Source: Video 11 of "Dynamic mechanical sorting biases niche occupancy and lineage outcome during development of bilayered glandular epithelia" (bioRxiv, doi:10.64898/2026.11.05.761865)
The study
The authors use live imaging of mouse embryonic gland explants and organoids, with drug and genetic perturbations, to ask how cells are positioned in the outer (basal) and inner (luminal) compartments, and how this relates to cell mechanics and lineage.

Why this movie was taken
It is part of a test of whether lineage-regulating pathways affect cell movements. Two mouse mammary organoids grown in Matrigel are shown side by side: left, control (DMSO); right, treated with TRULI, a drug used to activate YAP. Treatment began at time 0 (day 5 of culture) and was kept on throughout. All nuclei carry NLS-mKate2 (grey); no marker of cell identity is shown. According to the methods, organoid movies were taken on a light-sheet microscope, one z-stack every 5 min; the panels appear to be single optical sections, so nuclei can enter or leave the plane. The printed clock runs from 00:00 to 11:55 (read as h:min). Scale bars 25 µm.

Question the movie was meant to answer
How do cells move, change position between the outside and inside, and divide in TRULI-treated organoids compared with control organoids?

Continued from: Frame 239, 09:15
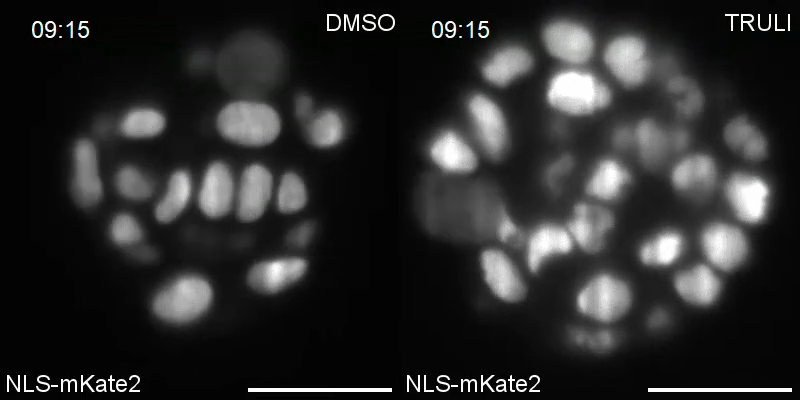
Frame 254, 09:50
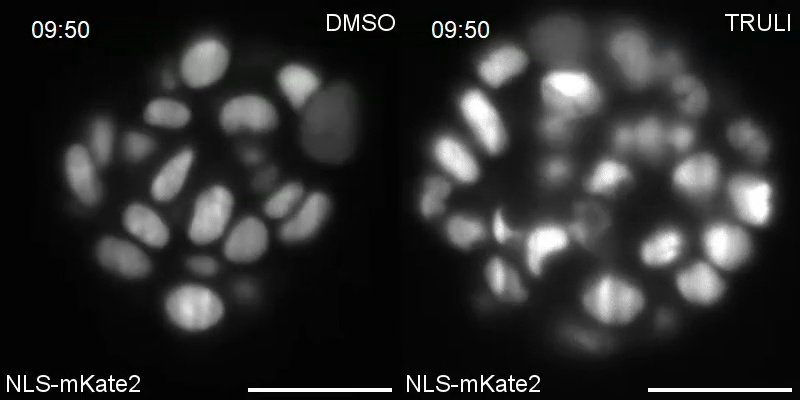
Mitosis continues in both organoids, but rearrangement remains strong only in the control. In TRULI, the left-flank cell elongates, cleaves by 09:30 and regains two nuclei by 09:40 as NLS-mKate2 is re-imported. One daughter sits at the edge, the other about 8 µm away and slightly deeper, so both stay near the outer layer. A crescent nucleus remains inward of them, probably a squeezed neighbour. The top surface cell disperses its reporter at 09:35 and remains uncleaved, above a flattened nucleus. Other cells mostly hold their places.

In the control, a left inner cell disperses its reporter at 09:20 and shows faint curved bands by 09:40, suggesting mitotic exit within about 20 minutes. The bent nucleus beside it straightens early, so that bend was not simply mitotic compression. The top cell likewise forms a faint curved nucleus at 09:35, then leaves the section. A swollen right-surface nucleus, intact at 09:40, enters mitosis by 09:45. The inner row breaks up as its right end descends and another nucleus enters below, fitting continued cell flow without demonstrated exchange.

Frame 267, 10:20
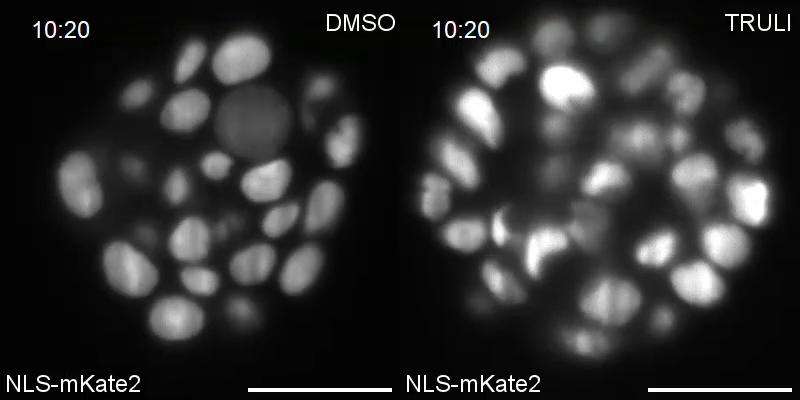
Dividing cells add nuclei to both control compartments, and this time a surface division can be followed to two daughters. The right-flank cell, still dim at 09:55, narrows and regains NLS-mKate2 at its lower end by 10:05. By 10:20 one clear nucleus and one fainter one, probably sisters, lie about 10 µm apart along the edge, as expected if the division ran parallel to the surface. A large inner nucleus loses its indentation and rounds up, then enters mitosis at 10:15, forming a dim sphere about 13 µm wide against the nucleus below.

The top control nucleus slides about 6 µm clockwise, while the right-surface one creeps only about 2 µm, upward and outward, rather than following it; this argues against whole-ball rotation. A lower-right surface nucleus appears while the nearby inner one persists, so no exchange is shown.

In TRULI, the top cell regains one visible nucleus, and the nucleus flattened beneath it expands, consistent with eased compression. A neighbouring outer cell disperses its reporter at 09:55 and cleaves by 10:10, probably obliquely, leaving one daughter deeper. Other cells hold position.

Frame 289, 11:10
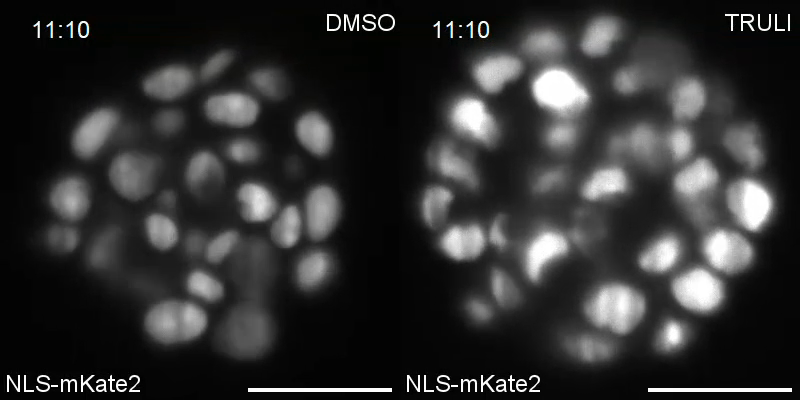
Mitosis reaches its densest point in the control interior, with three dim cell bodies side by side at 10:45. The upper sphere cleaves by 10:30, and a curved band of re-imported NLS-mKate2 in its outer half becomes an oval nucleus by 10:45, still beneath a surface cell. A faint nucleus about 7 µm deeper may be its sister, so even a division across the layer need not deliver a daughter to matrix. The cell below disperses its reporter by 10:30, then shrinks out of view by about 10:55 without a followable daughter. Beside it, the third body enlarges by 10:50 and is replaced by two dim halves at 10:55; both regain nuclei at 11:00–11:05, probably as inner sisters. The body to the left gives way to a small nucleus. A bottom surface cell disperses by 10:55 and remains uncleaved, and just inside it another inner cell enters mitosis at 11:05. This crowding of divisions fits many cells cycling close together, though chance synchrony is possible.

In TRULI, a lower-right outer cell disperses its reporter by 10:35 and shows one compact nucleus by 10:55; another, at upper right, enters mitosis at 11:00. The neighbours of both stay put, so division continues without the control's extensive rearrangement.

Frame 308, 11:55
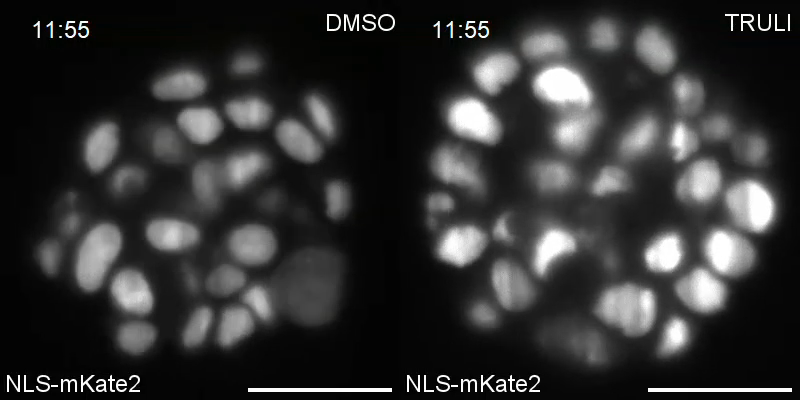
Mitosis moves to the control's matrix-facing layer, where one division clearly keeps both daughters outside. The large bottom nucleus is intact at 11:20; by 11:25 NLS-mKate2 fills a rounded body about 15 µm wide. It cleaves along the surface by 11:40, and two nuclei lie about 11 µm apart at that edge by 11:55. The earlier bottom mitosis regains a nucleus at 11:15, and an upper-right surface cell disperses its reporter at 11:20 and re-imports it by about 11:45. A lower-right surface cell enters mitosis by 11:55, probably squeezing the narrow nucleus beside it. Division has not left the interior: an upper-left inner cell becomes a dim, round body at 11:35, and the elongated dim body gives way to two stacked nuclei, probably sisters. Other control cells keep flowing through the section.

In TRULI, the upper-right cell regains a nucleus in place by 11:25, and a bottom surface nucleus spreads into a dim body from 11:45, probably mitotic. Neighbours hold position. To the end, TRULI-treated cells divide but scarcely rearrange, consistent with YAP activation restraining motility; one organoid each, of unequal starting size, cannot prove it, and no inside–outside exchange was demonstrable in either.

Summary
These mammary organoids are compact balls in which outer cells face Matrigel and inner cells touch neighbours. Cell crawling, crowding and division can all change a cell's position. NLS-mKate2 reports mitosis: it disperses at nuclear envelope breakdown and is re-imported into daughters, typically within 20–30 minutes.

Control cells moved throughout, in 5-minute steps of about 0.7–1 µm. Their flows reversed and differed between regions (01:20–03:10, 10:20), which argues against steady whole-ball rotation, although tilting probably contributed. They divided repeatedly inside (00:15–00:40, 01:15–01:35, 05:40–06:05, 10:15–11:05) and at the surface (02:10–02:55, 09:45–10:20, 11:25–11:55). The control's section widened from about 38 to 52–57 µm, through growth, a changed plane or both.

TRULI-treated cells largely kept their neighbours from the first minutes, with steps of about 0.3 µm. After early mitoses, none was clear from about 01:20 to 07:15. Four then clustered between 07:15 and 07:55, and divisions continued sporadically to the end without triggering wider rearrangement.

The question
The movie answers partly. The motility contrast is clear: the control's nuclear pattern is almost unrecognisable after 30–60 minutes, while many TRULI nuclei remain traceable near their starting places for hours. Cells divide in both conditions, roughly 25 visible mitoses in the control section against about 12 in TRULI, the latter mostly from 07:15 onward. This fits YAP activation restraining movement without blocking division.

The contrast is nonetheless present within the first 15 minutes, early for a transcriptional effect, so part of it may predate the drug. Size alone is an unlikely cause: in the study's DAPT movie, a DMSO organoid about as wide as the TRULI one also reshuffles within 30–60 minutes. In the YAP-S127A movie the same contrast points the same way but is weak.

Inside–outside exchange is not answered. Apparent swaps in the control (04:15, 05:20) involved nuclei crossing the section, and no complete exchange was demonstrable in either organoid. One organoid each and no YAP or lineage readout prevent attributing the contrast firmly to TRULI.

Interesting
1. Mitotic cells deform neighbours. Adjacent nuclei bend or flatten, then often recover (control 01:50, 02:20–03:10; TRULI 07:55–08:20). In the control one neighbour then slid about 10 µm into the space left by a dividing cell (02:25–02:55), whereas TRULI neighbours stayed put. Rounding may loosen packing only where cells are motile. I am fairly confident of the deformation, not of the positional effect. Membrane labelling with 3D tracking, with and without mitotic arrest, would test it.

2. From 07:15, visible TRULI mitoses lie in or near the outer layer, whereas control cells divide in both compartments. YAP activation might favour division near matrix, or the section might miss inner mitoses. My confidence is low. Whole-volume counts in size-matched organoids, with YAP staining and EdU, would test it.

3. Division orientation varies in the control. Some surface divisions keep both daughters at the edge (10:20, 11:55); one at the lower edge probably left a daughter about 5 µm deeper (00:55); and an inner division across the layer left its outer daughter beneath a surface cell (11:10). Division may therefore sometimes move a cell inward, but orientation alone need not set compartment. My confidence is moderate, since sisters can leave the plane. 3D lineage tracking with spindle, matrix and lineage markers, plus LGN disruption, would test it.

